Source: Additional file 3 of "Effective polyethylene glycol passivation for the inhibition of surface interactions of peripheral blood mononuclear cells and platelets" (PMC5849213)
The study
The authors graft a layer of PEG (mPEG2000-urea-triethoxysilane) onto glass cover slips and test how human peripheral blood mononuclear cells (PBMC) and platelets interact with it, by filming single cells and tracking their positions. Blood from healthy donors was collected with citrate, EDTA or heparin as anticoagulant; piranha-cleaned glass and glass covered with bovine serum albumin were used for comparison.

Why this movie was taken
It is the example of PBMC from citrate-treated blood on PEG-coated glass. Cells were isolated by density gradient centrifugation, which can leave some platelets, and added as a suspension in serum-free RPMI medium to a 0.8 mm high chamber with the coated cover slip as its floor. Bright field, 63x oil objective, no fluorescent marker, 37 °C, 5% CO2. Single panel, a section of the full field. The printed clock runs from 0h3m4s to 1h7m44s, about 8 s between distinct frames (worked out from the clock and frame count). Scale bar 10 µm.

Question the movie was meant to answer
How do the cells behave on this surface over about an hour, in shape and in position?

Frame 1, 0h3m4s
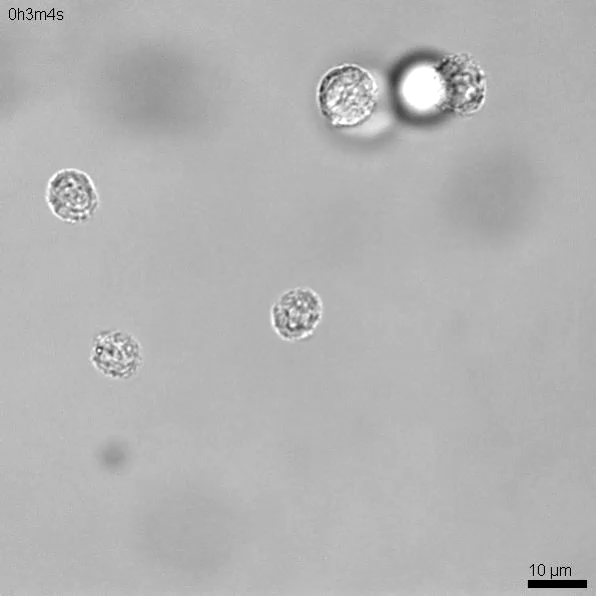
The cells here are freshly isolated mononuclear leukocytes, mostly lymphocytes with some monocytes, settling under gravity onto glass covered by a hydrated PEG layer. In blood, such cells stay round, with a membrane folded into microvilli over a contractile actin cortex. On a surface they can grip, usually through integrins binding adsorbed protein, they push out actin-driven lamellipodia, then flatten or crawl. In other work grafted PEG cut protein adsorption by about 90% (PMC3591106), and serum-free medium supplies little protein, so the test is whether these cells still find something to hold, and whether any attachment leads to spreading or migration.

Three minutes in, the cells are still round and unspread. Five lie near the focal plane: three measure about 8–9 µm, as expected for lymphocytes, while the upper pair are nearer 10 µm, possibly monocytes or large lymphocytes. Their granular texture and finely uneven rims probably reflect surface folds and internal granules; none shows a broad lamella or a clear front and rear. The broad blurred shadows are probably optical blemishes rather than cells. The strongly refracting sphere overlapping the upper-right cell lies out of focus, perhaps another cell above it. A single frame cannot tell whether the settled cells are anchored or merely resting.

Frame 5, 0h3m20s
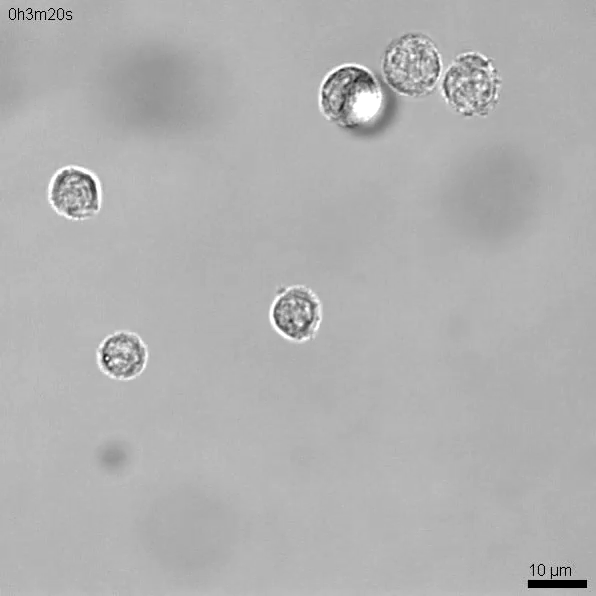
Sedimentation is still delivering cells to the PEG layer. The refracting sphere at the upper right was indeed another cell: within 16 s it sank into focus as a textured, round leukocyte about 10 µm across. It slid about 4 µm sideways on the way down, off the neighbour it had overlapped, and that neighbour moved about 2 µm away. The neighbour was probably nudged, or carried by fluid flow, which suggests weak anchorage. A second sphere, sharpening over the left cell of this group, is probably one more leukocyte descending.

The lone cells stay unspread. The lower-left one moved about 1 µm without a visible front, so passive drift is likelier than crawling. The left cell gained a blunt corner and the central cell a small bump, perhaps cortical actin activity, though rotation could expose such irregularities.

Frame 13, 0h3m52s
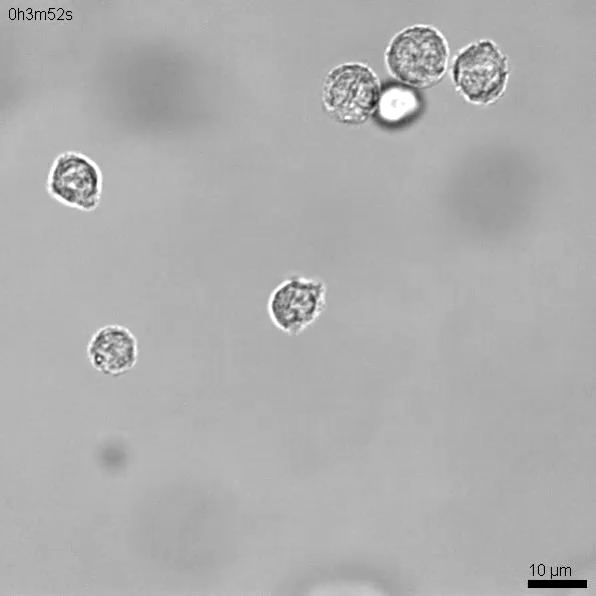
Several leukocytes are now changing shape without gaining a visible hold on the PEG. The left cell's blunt corner has become a tapered end, giving it a pear shape. The central cell put out a pale fringe on one side, then became angular with small points. Because these changes built up over 32 s, active remodelling of the actin cortex is now likelier than rotation alone, although neither cell has spread a flat lamella.

Every settled lone cell moved about 1.5–2 µm, all sharing a component in one direction, whereas the large left cell of the upper group shifted well under 1 µm, so the stage itself held still. The lower-left cell went as far as the others while staying round, so most of this travel is probably slow fluid drift over a weakly gripping surface. The left cell's taper trails its movement, but that is not yet proof of crawling.

In the upper group, the refracting sphere slid off the left cell within 16 s and then stayed in the gap between neighbours, still out of focus. Its identity is uncertain: perhaps a smaller leukocyte or a leftover red cell. Another blurred body is arriving at the lower edge, probably a suspended cell.

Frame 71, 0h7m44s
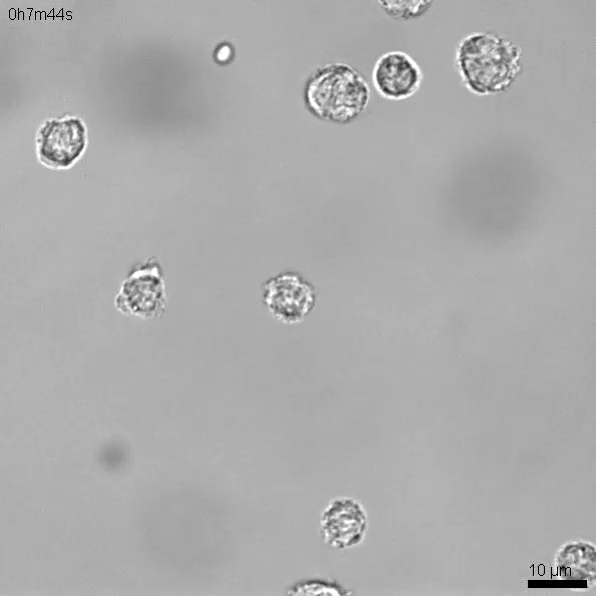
Eight minutes in, the leukocytes keep remodelling their cortex but still do not convert protrusion into spreading. The lower-left cell, round before, pushed out a forked projection, withdrew it within about 30 s, and now has a pale cap facing its net travel of 11 µm. The left cell lost its taper, and the central cell rounded up again. Protrusions that fail to anchor are probably pulled back by actomyosin.

Drift remains part of the movement, since the still-round top cell of the upper group also travelled about 8 µm. Uniform flow cannot explain it all, however: the central cell wandered back and forth along about 17 µm of path yet ended only about 2 µm away. Its steps, about 0.8 µm per 8 s, are the size expected from thermal jostling of a cell that is not firmly attached. Uneven gripping, collisions or some crawling may contribute.

The refracting sphere settled into a granular, 7–8 µm round cell, probably a small lymphocyte. The leukocyte arriving at the lower edge became irregular soon after landing, without flattening. A much smaller body now sinking in is possibly a leftover platelet.

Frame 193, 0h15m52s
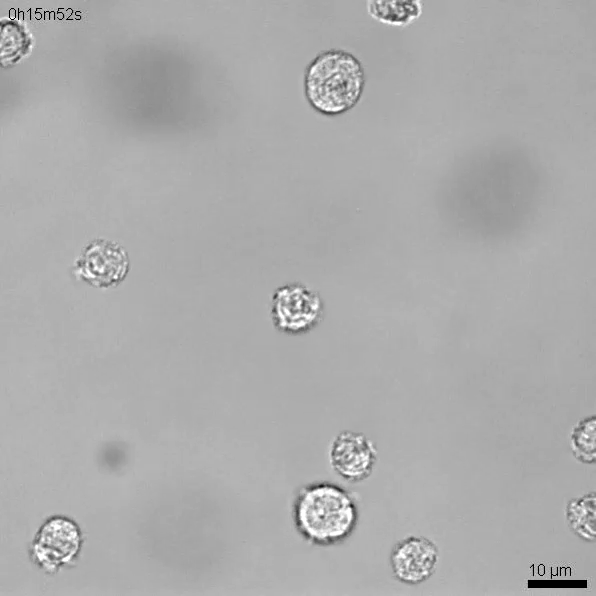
By sixteen minutes most leukocytes are still being carried over the PEG while remodelling their cortex, and none has spread; diameters stay near 8–10 µm. The left cell travelled about 18 µm, and the lower-edge cell and a large round cell below it about 11–13 µm, in broadly the same direction, as newcomers entered from below. That shared course again favours drift over independent crawling. The central cell and the large upper cell, however, shifted only about 2 µm, so some cells are probably held weakly, perhaps at a coating defect or a patch of protein.

Protrusions remain transient. The capped cell became wedge-shaped, then bilobed, then nearly round with one small projection; the lower-edge cell put out a side protrusion and lost it within about 90 s. The small lymphocyte turned from smooth to irregular while drifting. A slight focus change may exaggerate the large cells' roundness.

The possible platelet did reach the focal plane, as a body about 3–4 µm across, then slid to the upper edge of the field within about 40 s. A similar dark body skirted that edge for two minutes more without sticking.

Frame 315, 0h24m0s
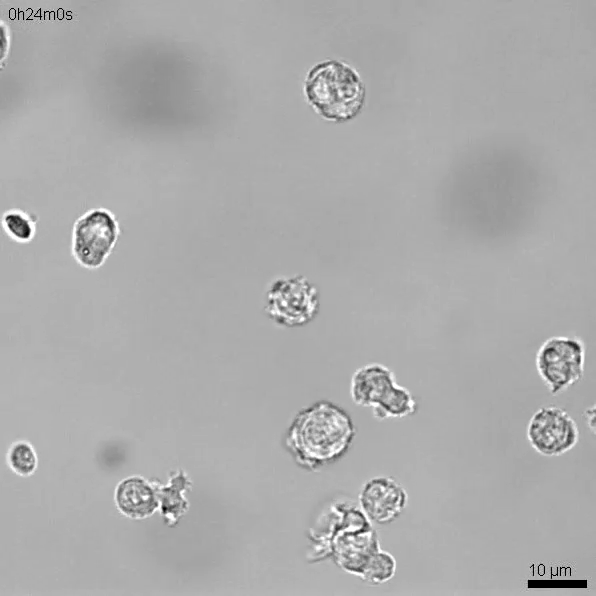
Around 20 minutes, several leukocytes moved from small cortical bumps to whole-cell polarisation. The lower-edge cell drew a narrow waist between a smooth lobe and a ruffled one; the lower-left cell now has a round body joined to a knobbly tail. This resembles the hand-mirror shape of motile lymphocytes, with a uropod where actomyosin contraction gathers membrane. An upper-right cell stretched to about 13 µm, then shortened to a pear within 80 s. A cell entering from below carries thin, folded membrane veils, possibly a monocyte's ruffles, largely lifted rather than flattened.

Two smooth bodies about 5 µm long that arrived may be platelets or red-cell remnants. One sank out of suspension across the lower-left cell between about 20m24s and 21m36s, just as that cell first became ruffled. Touch may have contributed, but timing alone cannot show it, and other cells polarised without such an encounter.

Round cells still drifted 11–15 µm together, but the lower-left cell travelled about 16 µm partly against their sideways course, a possible sign of self-driven movement. The central and large upper cells shifted only 1–2 µm, supporting local holding.

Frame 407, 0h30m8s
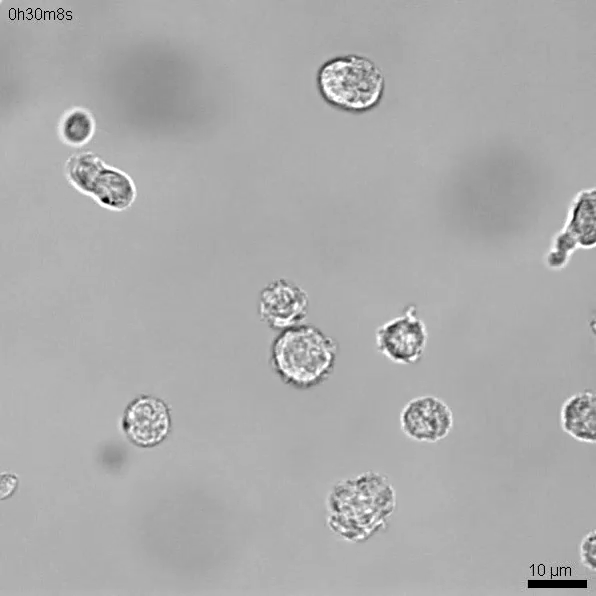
The leukocytes keep switching between polarised and round shapes, so their cortex is active but no shape becomes a stable, adherent one. The lower-left cell drew in its knobbly tail within a minute, and the veiled cell, first stretched to about 14 µm, gathered its folds back into a ruffled body near 11 µm. The waisted cell passed through a spindle to a compact body with one point. The upper-right cell polarised most persistently: from about 27 min it kept a beaded, briefly forked rear tail, probably a uropod, and travelled about 22 µm, tail trailing.

The large round cell still moved about 13 µm the same way without polarising, until it touched the central cell. That cell wandered only about 3 µm, fitting a loose tether.

Correction: moving against the drift is weaker evidence for crawling than I suggested, because a small oval body also went about 5 µm backward; Brownian motion or local flow could explain both. The dark body's outline changed from oval to round, suggesting an unattached disc tumbling.

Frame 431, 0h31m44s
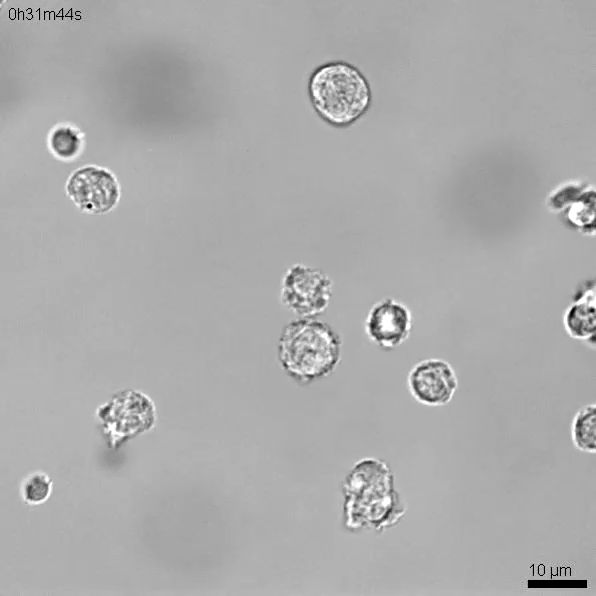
The leukocytes are exchanging polarised and round shapes within one to two minutes, as expected if actomyosin remodels each cortex without a firm hold on the PEG. The upper-left cell, two-lobed at first, lost its waist within about 16 s and rounded to about 9 µm by the end, while the spiked cell withdrew its points. The lower-left cell instead became ruffled and grew a pointed protrusion, but only after most of its 3 µm shift, so that protrusion cannot have driven it. The veiled cell stretched, with a smooth leading pole and frayed folds trailing its short advance, a polarity compatible with crawling or drag.

The upper-right cell kept its tail, yet the tail swung around the body, suggesting an unstable axis. A featureless round cell still drifted 6 µm.

The touching pair separated by about 3 µm, then nearly rejoined, so their contact was weak. The central cell jumped about 5 µm in 16 s while its neighbour barely moved, yet landed within 4 µm of the spot it has kept since the first frame. A loose tether, or a shallow trap it can rattle about in, therefore still fits, but a firm attachment does not.

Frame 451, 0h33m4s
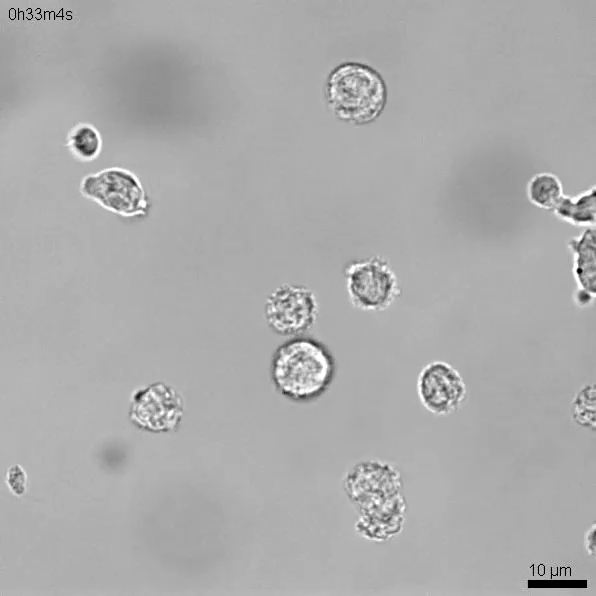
Polarity now appears in a cell that was round, showing that leukocytes still build asymmetric cortices after half an hour without flattening. The upper-left round cell raised a small protrusion within 24 s, enlarged it on the side it was moving toward, and became a pear about 11 µm long with one frayed end. Its 3–4 µm shift is not proof of crawling, because the small disc-like body beside it and the round top cell moved about 3 µm the same way.

Shape and travel also separate elsewhere. The veiled cell drew out a knob, then became two-lobed, moving only about 1 µm. The ruffled lower-left cell withdrew its point yet shifted 5 µm. At the right edge, a stretched process rounded within 8 s into a smooth lobe on a thin neck, probably through cortical contraction.

Correction: the touching pair travelled about 4 µm together, so their contact may be firmer than I suggested, though shared drift could also explain this.

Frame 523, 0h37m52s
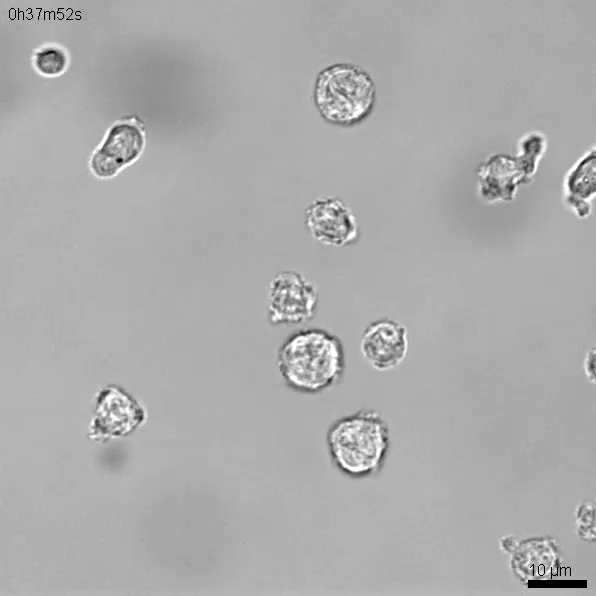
The lower-left leukocyte gives the best evidence so far of self-driven movement. It stretched into a lobed, waisted body and travelled about 10 µm over roughly 2.5 min, mostly against its neighbours' general course. Once round again, it moved about 12 µm back, roughly with them. Actomyosin-driven polarity with brief, weak grip could produce this, though local flow remains possible.

Elsewhere, cortical shapes still reverse. The two-lobed veiled cell became a 10 µm sphere within 48 s, then shifted about 7 µm while staying compact. The upper-left pear rounded, then polarised again for over two minutes. The lobed right-edge cell moved inward and now has a ruffled body with a knobbed stalk trailing. None has flattened.

In the central pair, the smaller partner's knob swung around its body, suggesting a cell free to rotate. Both partners shifted only about 2 µm, whereas several neighbours travelled 12–14 µm, so something restrains them.

Correction: a gap opened between the pair, so firm contact is unlikely.

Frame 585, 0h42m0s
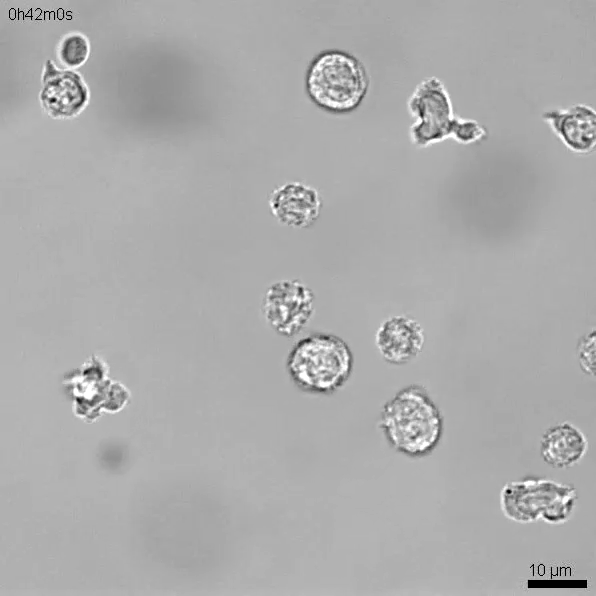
The stalked leukocyte on the right shows that a stable tail and net travel can finally line up. It kept its stalk for the whole four minutes, shifting only about 2 µm in the first two. It then travelled about 12 µm in the next two, with the stalk swinging round to trail behind the changing body. This fits a uropod behind an actively protruding front, although about 6 µm/min is slower than the 10–13 µm/min reported for T cells in lymph nodes or responding to chemokine (PMC4865483; PMC2845813), and drag on a passive tail is not excluded.

Drift remains a rival explanation, because a compact round cell near the right edge moved about 13 µm. The large lower cell, however, went about 10 µm sideways, opposite to the middle cell, so any flow must be uneven. The central pair again shifted under 2 µm.

Cortices still reverse: the lower-left cell rounded, then became multilobed, while the bilobed upper-left cell became round with one point and reached the small oval body, perhaps touching it. None has flattened.

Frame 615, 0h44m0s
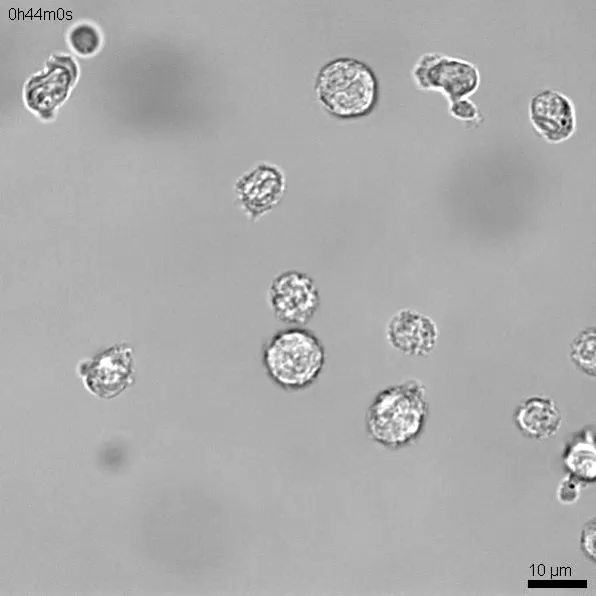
Two polarised leukocytes now move with their tails behind them, while compact neighbours take different courses, so self-driven migration with transient grip looks likelier than uniform drift. The stalked cell kept its knob throughout, as its body went from lobed to rounded and back to stretched. It advanced about 7 µm, and the stalk swung to trail that course, as expected of a uropod.

The lower-right cell, a plain oval at first, threw out lobes within 40 s, then gathered them into one body moving about 10 µm toward the right edge. A dark granule marked its rear and ended up in the trailing knob, so the same pole probably stayed the rear. A round cell just above it moved about 6 µm partly the opposite way. Uneven flow or drag on the tails is still not excluded.

The lower-left cell gathered its lobes into a compact body with one persistent knob. None has flattened.

Correction: the larger central cell moved about 4 µm around its partner, so the pair's restraint is weaker than I suggested.

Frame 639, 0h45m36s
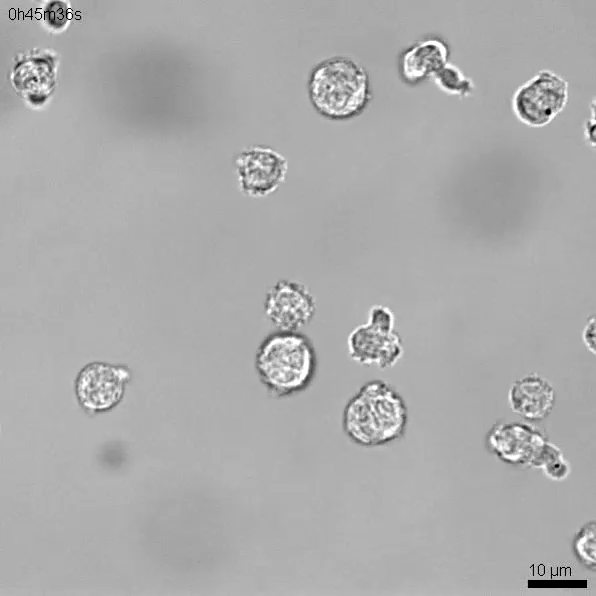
The granule-marked leukocyte at the lower right now reverses course while apparently keeping its rear pole. Its body broadened and lobed around the granule-bearing knob, then moved about 10 µm away from the right edge, whereas the knob shifted only about 4 µm and ended up trailing. A new actin-rich front may have swung the body around a uropod that was briefly held. The round cell just above moved only 3–4 µm, so self-driven movement remains likely. The stalked cell also advanced about 5 µm, tail trailing.

Polarity alone does not produce travel, however. The round cell beside the central pair grew a smooth lobe opposite a ruffled pole within about 50 s, then narrowed the lobe to a stump, while shifting 6 µm mostly across that axis. The large cell below it raised a smooth, bleb-like bulge and largely withdrew it. The small oval body turned narrow, supporting a tumbling disc.

Correction: the lower-left cell's knob was not persistent; the cell became ragged, then rounded up with a small knob on the opposite side.

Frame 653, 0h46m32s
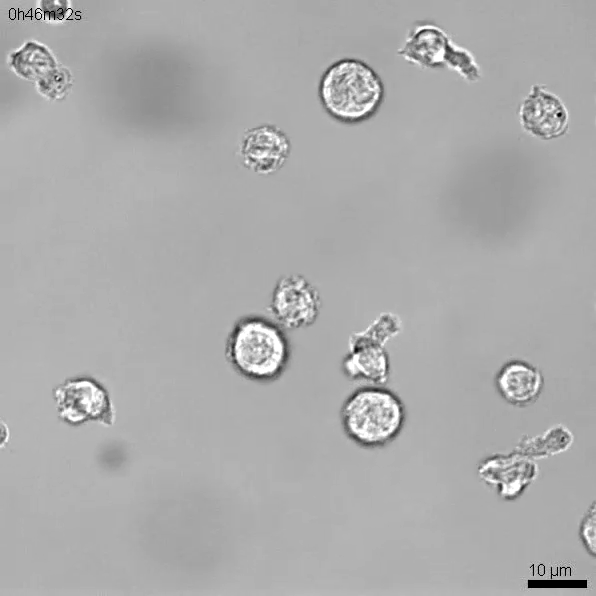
The granule-marked leukocyte now keeps its polarity while turning its axis about 60°, remodelling without much travel. Its body frayed and bent into an L-shape within about 40 s, then drew out to about 18 µm on a thin neck, while the granule stayed in the smooth knob. Body and knob each moved about 5 µm in roughly opposite directions, so internal contraction and extension, or pivoting near the neck, fit better than crawling.

The stalked cell also kept its tail, which swung around and back while the cell advanced only about 2 µm. The lobed cell beside the central pair kept its smooth lobe and extended the opposite pole until it reached, or nearly reached, the large round cell below, which had smoothed away its bulge. The upper-left cell became two-lobed, and the lower-left cell grew a trailing point. None has flattened.

Correction: because the granule-bearing knob moved as far as the body, I no longer think it was a held anchor.

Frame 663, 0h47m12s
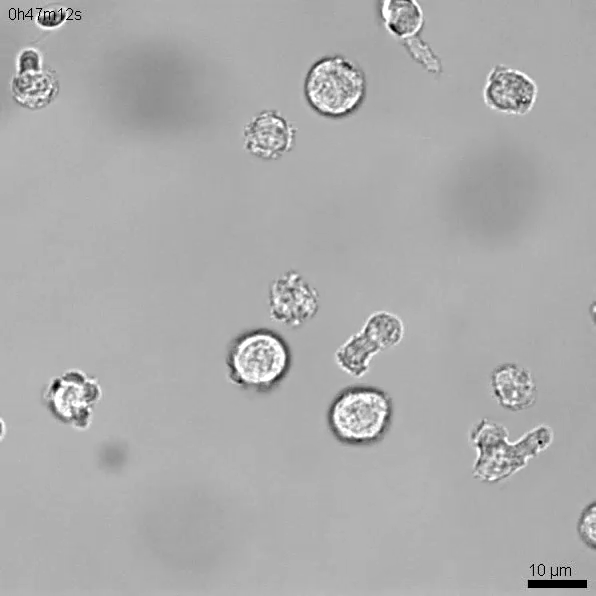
The polarised leukocytes are redistributing their contents between their two poles, probably because cortical contraction at one end pushes cytoplasm through the neck into the other. Beside the central pair, the lobed cell's smooth lobe grew to 6–7 µm almost in place while its ruffled body narrowed to a stalk. The upper-left cell did likewise: one lobe shrank to a stubby knob within about 30 s as the other swelled into the main body. The lower-left cell traded its point for several smooth, rounded lobes, more like blebs than flat lamellae.

The granule-marked cell's front forked as its neck thickened, and both ends moved 3–4 µm, granule trailing, which fits crawling better than the preceding pivot. The stalked cell advanced about 6 µm with its tail behind it, but a nearby compact cell went equally far in much the same direction, so drift may have contributed.

Correction: the lobed cell's contact with the large cell below, if any, was brief, since a clear gap has opened.

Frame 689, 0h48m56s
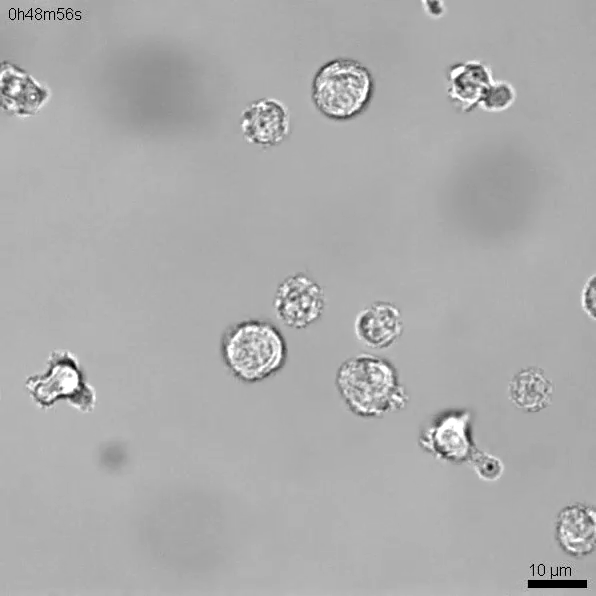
The best case for self-driven migration strengthens here: the stalked leukocyte left the field at the top with its tail still trailing, the tail tip covering about 10 µm in 104 s. The large round top cell moved only about 1.5 µm and the compact neighbour about 5 µm sideways, so drift now explains little of this run.

The granule-marked cell also travelled about 8–10 µm, against the 3 µm shift of the round cell beside it. Its front rounded, frayed and stretched in turn while its axis swung about 60°, yet the granule stayed in the trailing knob, as expected of a lasting uropod. Its body ended bright and rounded on a thin neck, perhaps lifted off the PEG.

Beside the central pair, the lobed cell absorbed its stalk within about 70 s and became round, supporting cytoplasmic transfer into the smooth lobe. Conversely, the compact upper-right cell pinched out a smooth lobe, and the large cell below the pair grew a ragged tuft that persisted about a minute. None has clearly spread.

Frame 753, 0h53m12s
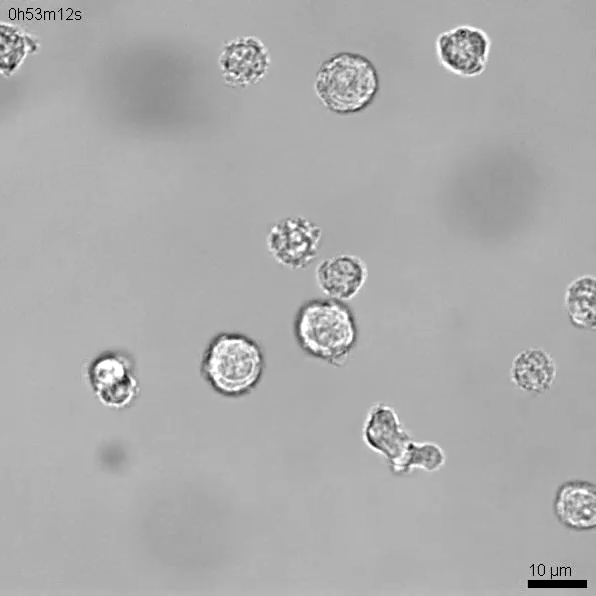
The granule-marked leukocyte dismantles its polarity and rebuilds it. Within about 80 s its cytoplasm shifted into the granule-bearing knob, which became the main body while the old front shrank to a remnant. The cell then balled up into a ragged sphere, spread ruffled projections on one side and drew out a new knobbed tail on the other, travelling about 9 µm with the tail behind. Actomyosin has probably re-established a front and rear, with grip still transient. The upper-right cell likewise emptied one lobe into the other and became compact, while the lower-left cell stayed mostly round for over two minutes before becoming two-lobed.

The central cell has come free. From the first frame it had wandered within about 4 µm of one spot, but from about 51m50s it moved off with its neighbours, covering some 10 µm by the end. It changed little in shape, so whatever held it probably let go passively. Drift then carried it, as it carried several compact cells 10–12 µm with a shared component, whereas the large top cell moved only about 1 µm and remains held. None has flattened.

Corrections: the granule knob was not a lasting uropod, since it became the body; the central pair has parted by more than 10 µm, so no durable tether joined them.

